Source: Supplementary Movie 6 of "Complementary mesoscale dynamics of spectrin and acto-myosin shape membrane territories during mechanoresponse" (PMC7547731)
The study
The authors examine how βII-spectrin, a protein of the membrane skeleton under the plasma membrane, and the actin cytoskeleton are arranged and move when cultured cells spread, contract or are mechanically challenged.

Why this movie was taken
It tests what the actin-binding domain of βII-spectrin does. Mouse embryonic fibroblasts express GFP-βII-spectrin lacking that domain (∆ABD, green) together with fluorescent actin (RFP-actin in the paper's spreading assays, magenta); the cells also keep their own spectrin. Suspended cells are dropped onto fibronectin-coated glass and filmed live as they attach and spread. Fluorescence is by TIRF, which shows only what lies close to the glass. Panels, left to right: merge, βII-spectrin, actin, and DIC (transmitted light). The printed clock reads 5 s in the first frame and 740 s in the last; the methods give 2-5 s per frame. Scale bar 20 µm. It is not stated whether the file shows one cell or several clips.

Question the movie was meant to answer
How do the cell's outline, the mutant spectrin and actin behave over time while a cell expressing this mutant spreads?

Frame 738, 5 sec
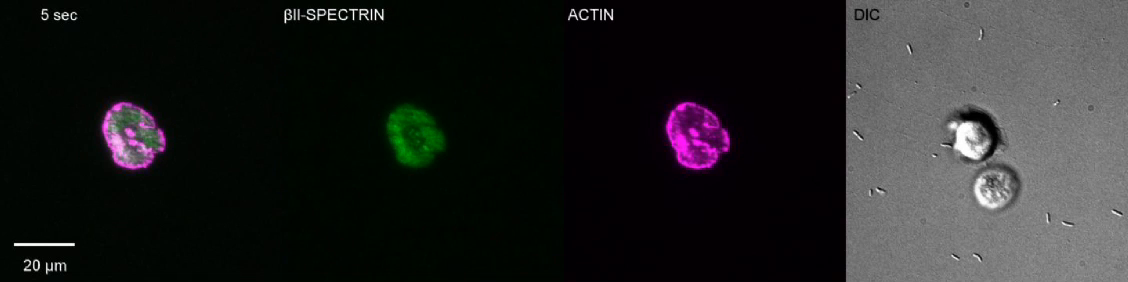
A fibroblast newly landed on fibronectin is beginning to build its contact with the glass, using two linked systems. Integrins grip fibronectin while actin polymerises at the edge to push the membrane outward and myosin pulls back on the network. Beneath the membrane, αII/βII-spectrin tetramers normally form an elastic meshwork that joins short actin filaments through the actin-binding domain of βII, and holds the membrane through ankyrin and lipid-binding sites. ∆ABD should keep its membrane and αII contacts but lose its own grip on actin. The experiment therefore asks whether spectrin's arrangement and the cell's spreading depend on that grip, although endogenous spectrin may compensate in part.

At 5 s the cell already has a footprint about 22 µm across, yet DIC still shows a rounded, thick body, so spreading is at an early stage. Actin is concentrated in a cortical rim, in arcs bounding rounded lobes and in dense patches inside. The lobes may be blebs flattened against the glass or separate early contacts. The mutant spectrin is more diffuse, dimmer toward the centre and without a matching bright rim, so the two proteins are already distributed differently. The touching neighbour gives no TIRF signal; it is probably non-expressing or not yet attached.

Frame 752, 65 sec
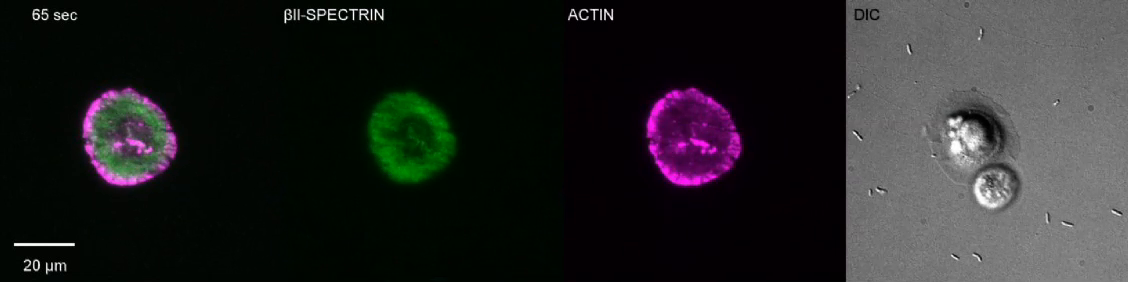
The fibroblast has entered fast, nearly isotropic spreading: its footprint grows from about 22 to 33 µm across in 60 s, its edge advancing at about 6 µm per minute at first and about 4 by 65 s. DIC shows a thin skirt emerging around the still-thick body. The notches between lobes fill first, giving one continuous margin. As they fill, the actin rim widens into a band with short radial streaks, which fits a lamellipodium driven by branched actin polymerisation, the streaks probably being bundles or ridges. Internal arcs and a patch near one edge fade, perhaps as cortical actin is dismantled and recycled, while a central actin bar persists.

∆ABD spectrin expands behind this front as a diffuse annulus, weak in the actin-rich band and dim at the centre, where membrane may lie farther from the glass; within that dim centre it is slightly brighter over the actin bar. Losing its actin grip does not stop it following the spreading membrane, but dense new actin may exclude it, or it may simply arrive later. The neighbour stays round.

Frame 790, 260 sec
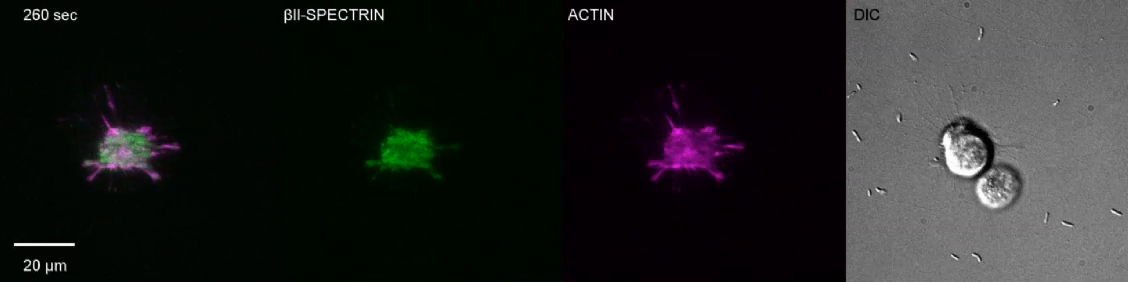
The fibroblast switches from spreading to collapse, so its early spreading was not stably held. Its footprint grows, more slowly, to about 38 µm by 140 s, while the central actin bar gives way to broad central actin. This could be contractile network assembling or basal cortex moving closer to the glass; spectrin's dim centre filling by 170 s favours some of the latter.

The lamellipodial actin rim then breaks up, first on one side and everywhere by 200 s, and the edge frays into radial spikes. By 260 s the main footprint is only about 17 µm and DIC shows a rounded body. Actin-rich retraction fibres remain, presumably tethered at surviving adhesions. Probably protrusion stopped and myosin tension outpulled young adhesions.

∆ABD spectrin withdraws with the body and enters only a few fibres faintly, as expected if it follows membrane rather than actin bundles. Weakened membrane–actin coupling could cause the collapse, but phototoxicity or poor adhesion could too.

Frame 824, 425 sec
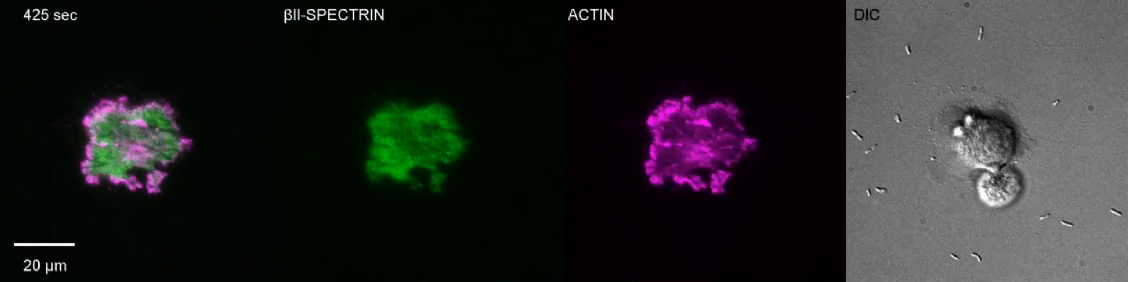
The fibroblast reverses its collapse and spreads again, so its integrins and actin machinery still work. This weakens irreversible phototoxic damage as the explanation; poor early adhesion or unstable membrane–actin coupling remain possible. The body contact first shrinks slightly further, to about 16 µm at 290 s. Actin-rich lobes then emerge, some at the bases of retraction fibres, probably where surviving adhesions support renewed polymerisation. The lobes broaden and many merge into a scalloped rim; the footprint reaches nearly 30 µm by 380 s, then grows more slowly, and DIC again shows a thin skirt.

∆ABD spectrin fills in behind the actin lobes but remains sparse in the densest actin, repeating the first spreading pattern. At one notch, the old actin-rich edge persists as an internal bar while new lamella forms beyond it. An actin-rich contact beside the neighbour grows from a fibre-tip bulb yet stays separate in TIRF; it is probably linked by membrane lying above the glass.

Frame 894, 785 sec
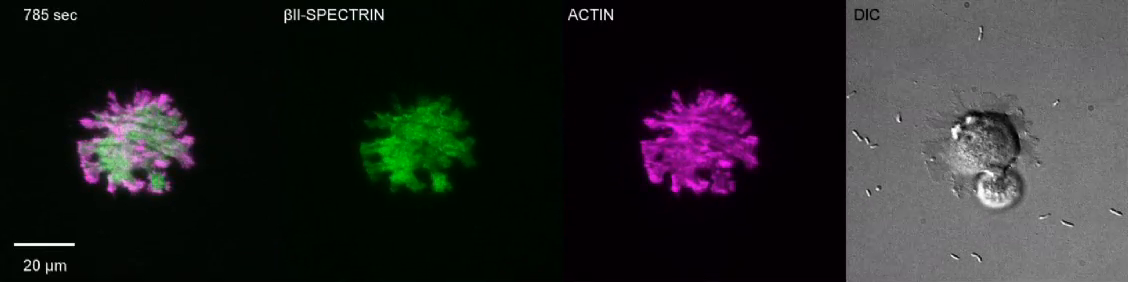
The fibroblast changes from re-spreading to holding its area: the footprint gains only a few micrometres, to about 38 µm, because local protrusions repeatedly fail. One broad lamellipodial lobe advances by 485 s, with dense actin at its base, then withdraws by 545 s and leaves spikes. A smaller, actin-capped lobe on the same flank appears at 665 s and is gone by 725 s. These resemble miniature versions of the earlier collapse, probably myosin pull exceeding weak adhesion locally, while the remaining contacts hold.

From 545 s, roughly parallel actin bundles span the cell and persist. They resemble early contractile stress fibres; the fingered margin, with notches between protruding tips, would fit tension between discrete adhesions, though neither myosin nor adhesions are labelled.

∆ABD spectrin enters and leaves the lobes with the membrane and becomes patchy and streaky. It stays depleted in the actin-rich margin, but inside the cell it is about as bright over the actin bundles as between them. Its inner pattern therefore does not simply follow or avoid the bundles, as expected if the mutant is placed by membrane or endogenous spectrin rather than by actin.

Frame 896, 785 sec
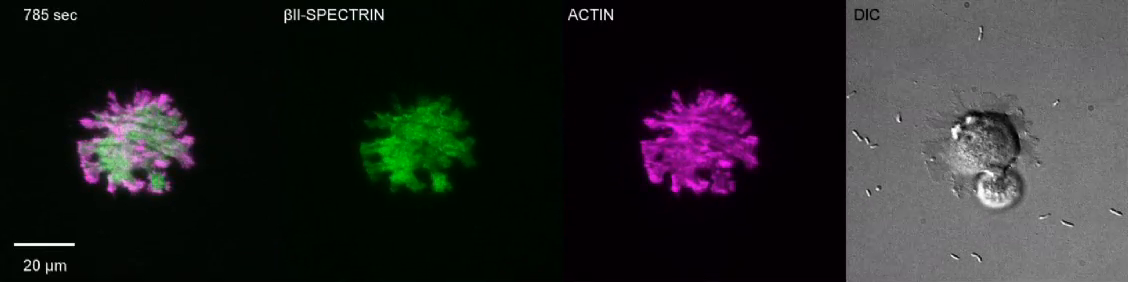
The clock still reads 785 s and the fibroblast is unchanged, so no biological time has passed. This repeated frame cannot show whether the cell has stabilised or would have retracted again.

The state it holds does bear on the question. Actin fills the finger-like tips at the margin, where ∆ABD spectrin is faint, while the mutant is strongest further in, in patches that lie both over and between actin bundles. Across this clip, the mutant has followed the membrane through spreading, collapse and re-spreading while staying sparse in actin-rich margins. Direct actin binding by the labelled molecule is therefore not needed for it to travel with the cell. Nor does its sparse rim show what the missing domain does: in a companion clip, full-length βII-spectrin is also weak in the lamellipodial rim of a spreading fibroblast. The cell's unstable edge fits weakened membrane–actin coupling, but poor adhesion or cell-to-cell variation remains possible.

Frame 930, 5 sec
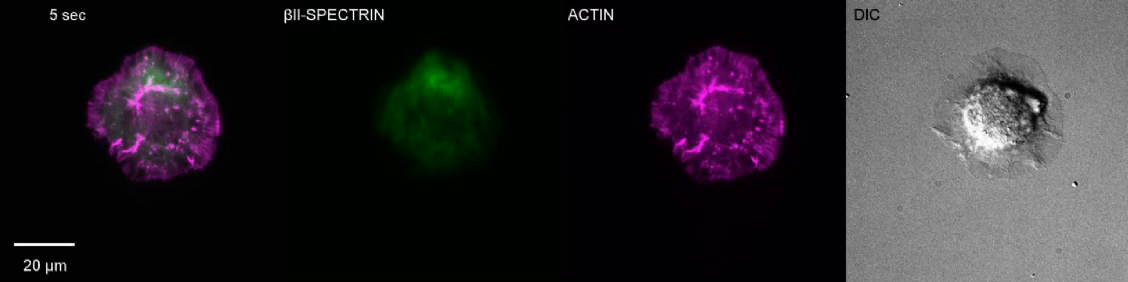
A different fibroblast is now on view, without a touching neighbour, so its clock has restarted and nothing here continues the first cell's re-spreading. At 5 s this cell is already well spread: its footprint is about 44 µm across, roughly twice the first cell's at the same clock reading, so the clock does not count from landing. DIC shows a thin skirt around a still-thick body.

Actin forms a nearly continuous margin with fine radial streaks, which fits a lamellipodium with bundles or ridges built into it. Further in lie bright foci, short bundles and a branched bar, perhaps remnants of the rounded cell's cortex or early contractile structures.

∆ABD spectrin is again diffuse and weak in the actin-rich margin, but it is brightest beside and partly over the central bar, so exclusion by dense actin is not absolute. No collapse is visible yet; this cell can test whether the first cell's instability was individual.

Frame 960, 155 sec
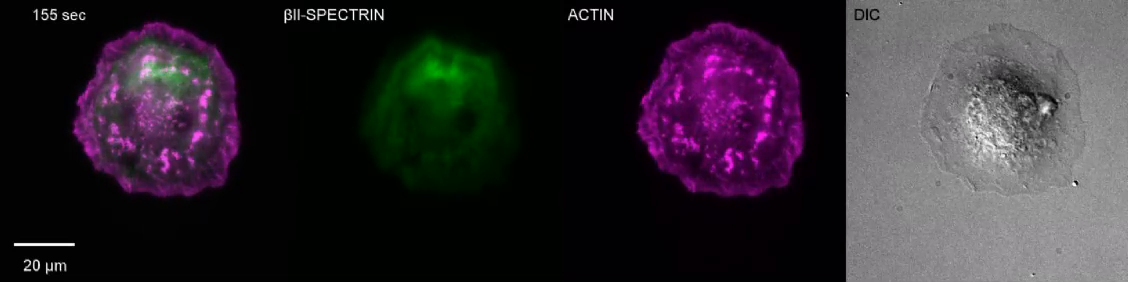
This fibroblast spreads steadily without collapsing, so the first cell's instability is not automatic in ∆ABD-expressing cells, though retraction may still come. Its footprint grows from about 44 to 56 µm, an edge advance near 2.5 µm per minute, roughly half the first cell's fastest rate. Protrusion fills a marginal notch by about 95 s and leaves a smoother actin rim, while DIC shows a wider skirt and flatter body.

The central actin bar largely breaks up by 50 s. Actin patches form a ring around the centre that becomes clearer by 125 s, and one flank stays almost fixed as the margin moves beyond it. This ring may mark a lamella boundary or be anchored near early adhesions. Fine central puncta also appear, perhaps membrane folds or endocytic actin.

∆ABD spectrin expands behind the margin, still weak at the edge and strongest where the bar was. A round spectrin-poor spot develops on one side, possibly membrane lifted from the glass.

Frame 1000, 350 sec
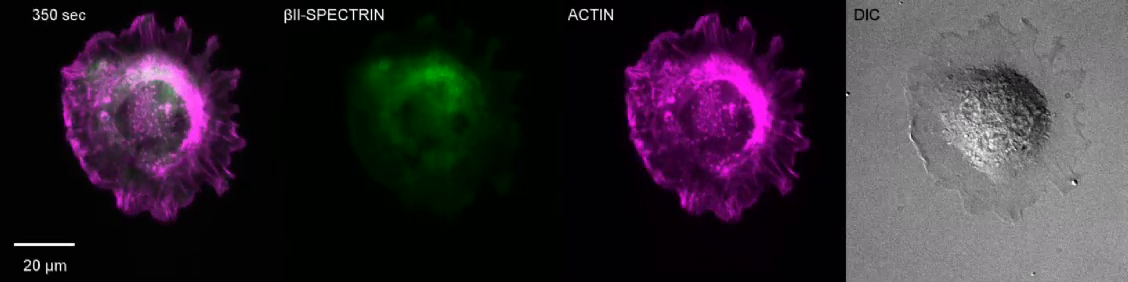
The fibroblast shifts from smooth spreading to building what looks like a contractile lamella, while its margin still advances, though more slowly and unevenly. Between 155 and 245 s the actin patches join into a nearly continuous ring. It hardly narrows, so neighbouring patches probably link up and recruit actin while adhesions or the thick body resist closure. Thereafter one side thickens into a dense crescent as the opposite side thins and breaks up. The crescent grows inward: its inner edge moves in by about 4 µm by 350 s while its outer edge stays within about 1 µm. Contraction may be gathering cortical actin from beneath the body against an outer edge held by adhesions, or basal cortex may be coming closer to the glass there; neither myosin nor adhesions are labelled.

From about 245 s the margin beside the forming crescent breaks into finger-like tips, and fingering spreads around much of the cell. Protrusion probably persists at stronger adhesions while the membrane between lags or is pulled back. The footprint nevertheless reaches about 62 µm, without general collapse.

∆ABD spectrin remains faint in the fingers but overlaps part of the crescent, while the crescent's densest flank holds less. Dense actin therefore does not uniformly exclude it.

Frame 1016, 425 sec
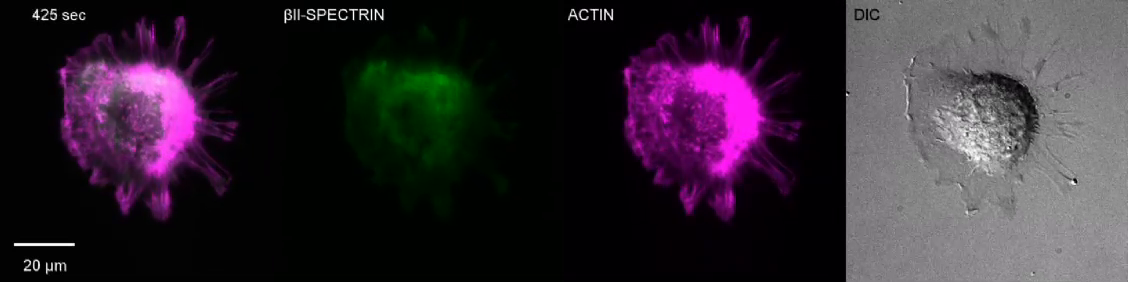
The fibroblast stops spreading and retracts unevenly, so the instability was not confined to the first cell. Membrane between the finger tips withdraws, mostly on the crescent's flank, while many tips stay near their old positions. This leaves actin-filled retraction fibres, presumably tethered by surviving adhesions. DIC shows that flank's skirt disappearing up to the thick body, while the opposite flank keeps a broad skirt with a sharpened edge, perhaps ruffling or lifting.

The actin crescent keeps broadening inward, from roughly 6 to 12 µm along its middle, fastest after 380 s, while its outer edge moves in 3–4 µm. Cortical actin may be flowing and compacting under myosin tension; basal cortex settling closer to the glass could add TIRF signal.

As the crescent advances, an actin-poor, ∆ABD spectrin-rich patch inside it shrinks and disappears. The mutant stays strongest at one end of the crescent, much weaker along its dense flank, and only faint in the fibres. This clip alone cannot attribute the retraction to losing the actin-binding domain.

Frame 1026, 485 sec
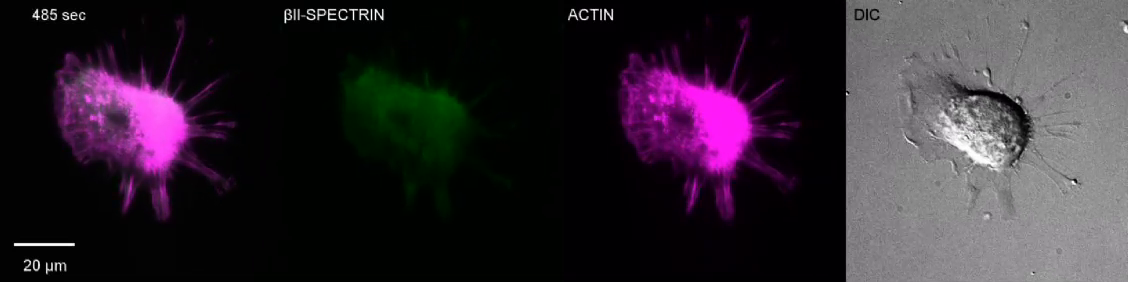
The fibroblast's retraction becomes strongly one-sided. The shoulder at one end of the actin crescent withdraws by about 8 µm, straightening that flank, while the outer edge on the crescent's dense side moves in only about 3–4 µm. The far edge of the opposite skirt barely shifts, probably because its adhesions resist better. DIC shows the thick body compacting into an oval beside this skirt, and a few retraction fibres thin or disappear as others hold.

The crescent becomes a solid actin cap, widening from about 12 to 18 µm mainly inward. Its dense area hardly changes, near 250 µm², because it shortens end to end as it thickens. Contraction rearranging existing cortical actin on the flank losing its footing would give this; myosin remains unseen.

∆ABD spectrin does not brighten with the cap. It loses its bright end and spreads more evenly beneath the body, including dense actin. This weakens simple settling toward the glass as the cap's cause, though bleaching could mask a rise. One small central spot lacks both proteins, supporting locally lifted membrane there.

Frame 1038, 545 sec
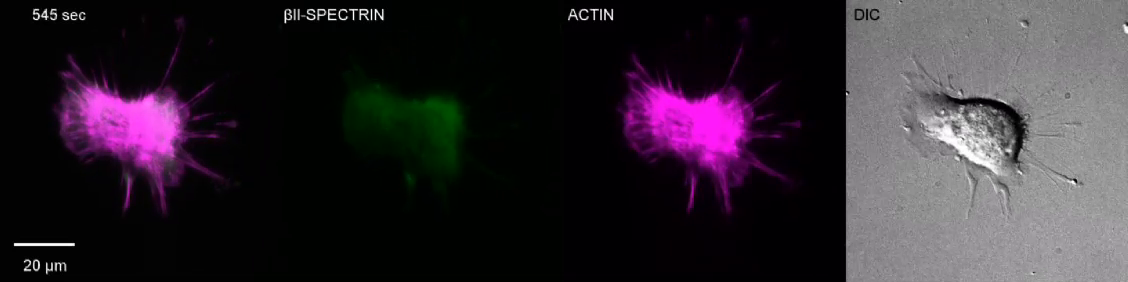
The fibroblast's retraction changes sides. The skirt that had held now loses ground, while the flank that collapsed begins to protrude again. Membrane between the skirt's finger tips withdraws, leaving bare fibres at its corner, and the margin where skirt meets body pulls in by about 6 µm to form a concave waist. Tension slung between surviving adhesions would give this shape. DIC shows the skirt tapering against the compact body.

The cap's dense outer edge retreats another 2–3 µm as actin spreads across the body and into the skirt, nearly filling the central dark spot. Thin, actin-poor lobes appear beyond the cap, first at one shoulder by about 500–515 s, then at the other by 530–545 s. Contraction may be relaxing there, allowing renewed polymerisation, or pressure may be pushing out blebs.

∆ABD spectrin enters these lobes and brightens along this flank as actin thins, making bleaching a less likely reason for its earlier failure to brighten. It again follows membrane rather than actin density.

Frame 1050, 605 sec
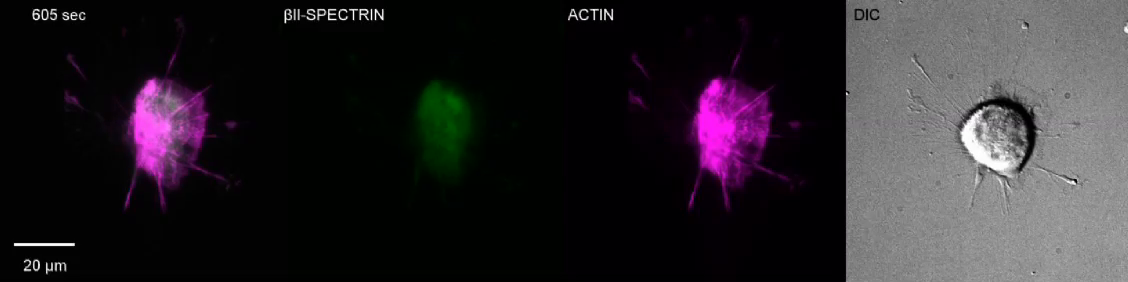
The fibroblast loses its last large skirt in an abrupt release. The skirt's far edge barely moves until 575 s, then withdraws by about 20 µm within 30 s, first narrowing to a pointed tail. This is far faster than earlier retractions and fits tension recoiling as shared adhesions fail one after another. A few actin-containing fibre tips stay in place, so some attachments survive, while DIC shows the body rounding up.

On the opposite flank, the actin-poor lobes merge into a streaked sheet that advances about 5–6 µm, about half before the release and half during it. Their persistence and streaks now favour a lamellipodium over blebs. The cell has therefore reversed its polarity: dense actin lies along the collapsed skirt's side, as if rear cortex gathered there, with protrusion opposite, though no net migration is established.

∆ABD spectrin withdraws with the skirt and concentrates beneath the body, overlapping much of the dense actin but staying faint at the new sheet's edge.

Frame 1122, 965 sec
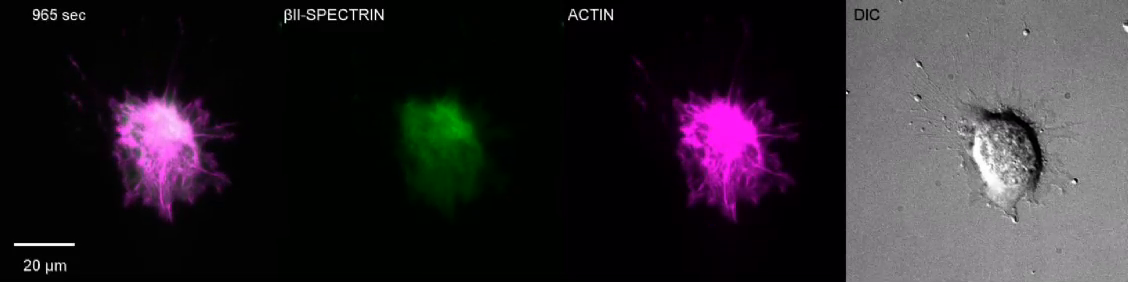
The fibroblast recovers from collapse by respreading in most directions, so its adhesion and polymerisation machinery still works. First, the new sheet fails: it advances 1–2 µm more until about 635 s, then its edge withdraws by about 2–4 µm by 665 s and up to 6 µm by 710 s, leaving spikes. My earlier reading of reversed polarity therefore described only a transient state. Thin lobes appear elsewhere, but some withdraw by 725 s. From 785 s lobes hold and multiply, often along old retraction fibres, whose surviving adhesions probably support renewed protrusion. They join by 845 s into a scalloped margin about 40 µm across including tips, which then barely grows. DIC shows the round body becoming a broader oval.

Dense actin shifts off the former skirt's side and, from about 695 s, builds into a large patch beneath the body. Contractile flow could gather it there, or basal cortex could approach the glass.

∆ABD spectrin expands with the lobes, stays faint at their tips, and becomes brightest over part of this dense patch. Co-enrichment favours some settling toward the glass, and again shows that dense actin need not exclude the mutant.

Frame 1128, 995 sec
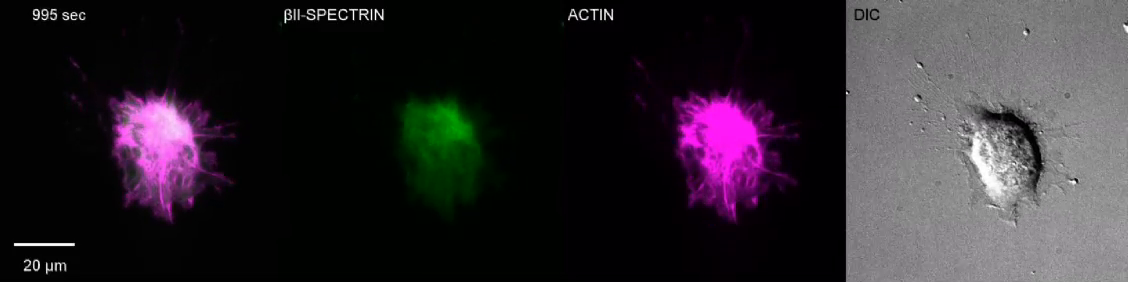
The fibroblast holds its recovered footprint, at about 40 µm including tips, with neither renewed spreading nor collapse over these 30 s. Protrusion and contraction are probably near balance. The long radial bundles and distant fibre tips stay in place, so the adhesions presumed to anchor them have not let go, although the load on them is not shown. Within this fixed outline actin shifts only slightly: a side patch becomes more solid, and a few marginal tips sharpen. DIC still shows a thick, oval body, so the cell has not returned to its earlier flat, broad spread.

∆ABD spectrin likewise keeps its pattern, brightest over part of the dense actin patch and faint in the tips. That overlap is therefore not a momentary coincidence, but it could reflect basal cortex close to the glass or endogenous spectrin rather than binding by the mutant. Earlier plateaus gave way to retraction, so this short pause does not show lasting stability.

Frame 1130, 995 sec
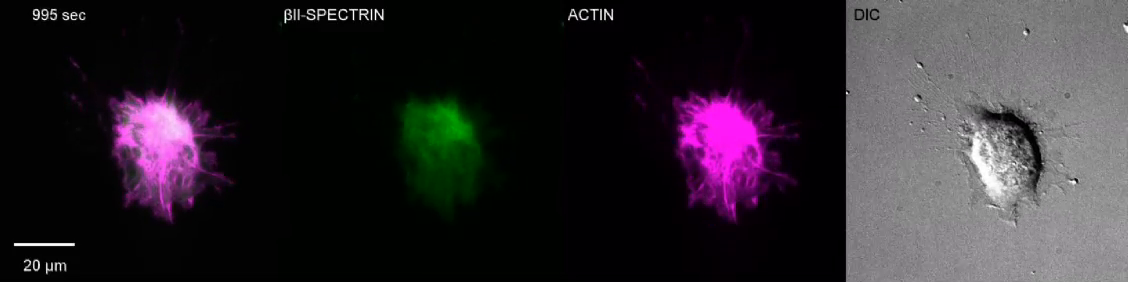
The clock still reads 995 s and the fibroblast is unchanged, so no biological time has passed, and this repeat cannot show whether the recovered footprint would hold.

The held state does show how far the cell's old territory remains attached to it. The distant actin remnants beyond one flank look like short, broken segments in TIRF, but DIC shows fine, straight threads running from several of these tips back toward the body. They are therefore probably still tethered by membrane too thin, too high or too poor in actin for TIRF, although DIC cannot show whether the threads carry tension.

Both fibroblasts spread, retracted and spread again, while ∆ABD spectrin followed the membrane and stayed faint at actin-rich tips. In this second cell it also overlapped dense actin beneath the body, so the two proteins' separation depends on place and time. Repeated instability fits weakened membrane–actin coupling, but two cells cannot establish that cause.

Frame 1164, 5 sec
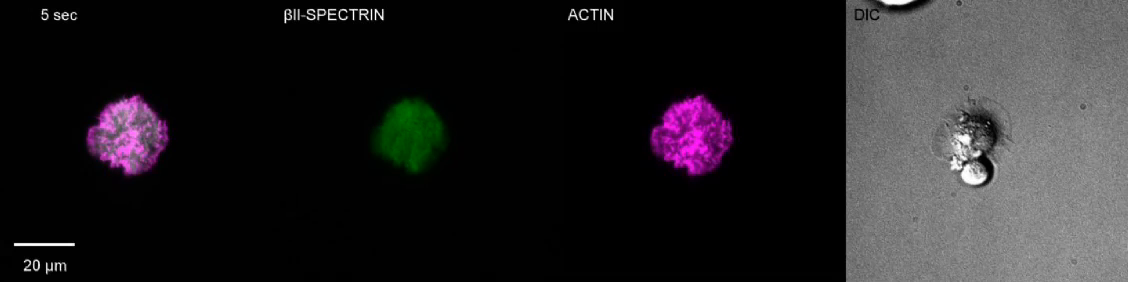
A third fibroblast is now on view, with its clock restarted, so the second cell's recovery ends unresolved. This cell has already begun to spread: its footprint is about 26 µm across, between the starting sizes of the other two, and DIC shows a thin skirt with fine radial lines around a thick body. A small round object, perhaps another cell or a large bleb, touches the body but gives no TIRF signal.

Actin forms a coarse network of dense patches and gaps across the whole underside, rather than a clear rim around a distinct interior. This may be rounded-cell cortex being remodelled, or many small sites of polymerisation at the basal membrane. ∆ABD spectrin is much smoother, with faint streaks, and continues through the actin-poor gaps. Those gaps therefore probably contain membrane near the glass, so uneven contact alone does not explain the actin pattern. Only later behaviour can show whether this cell's spreading holds.

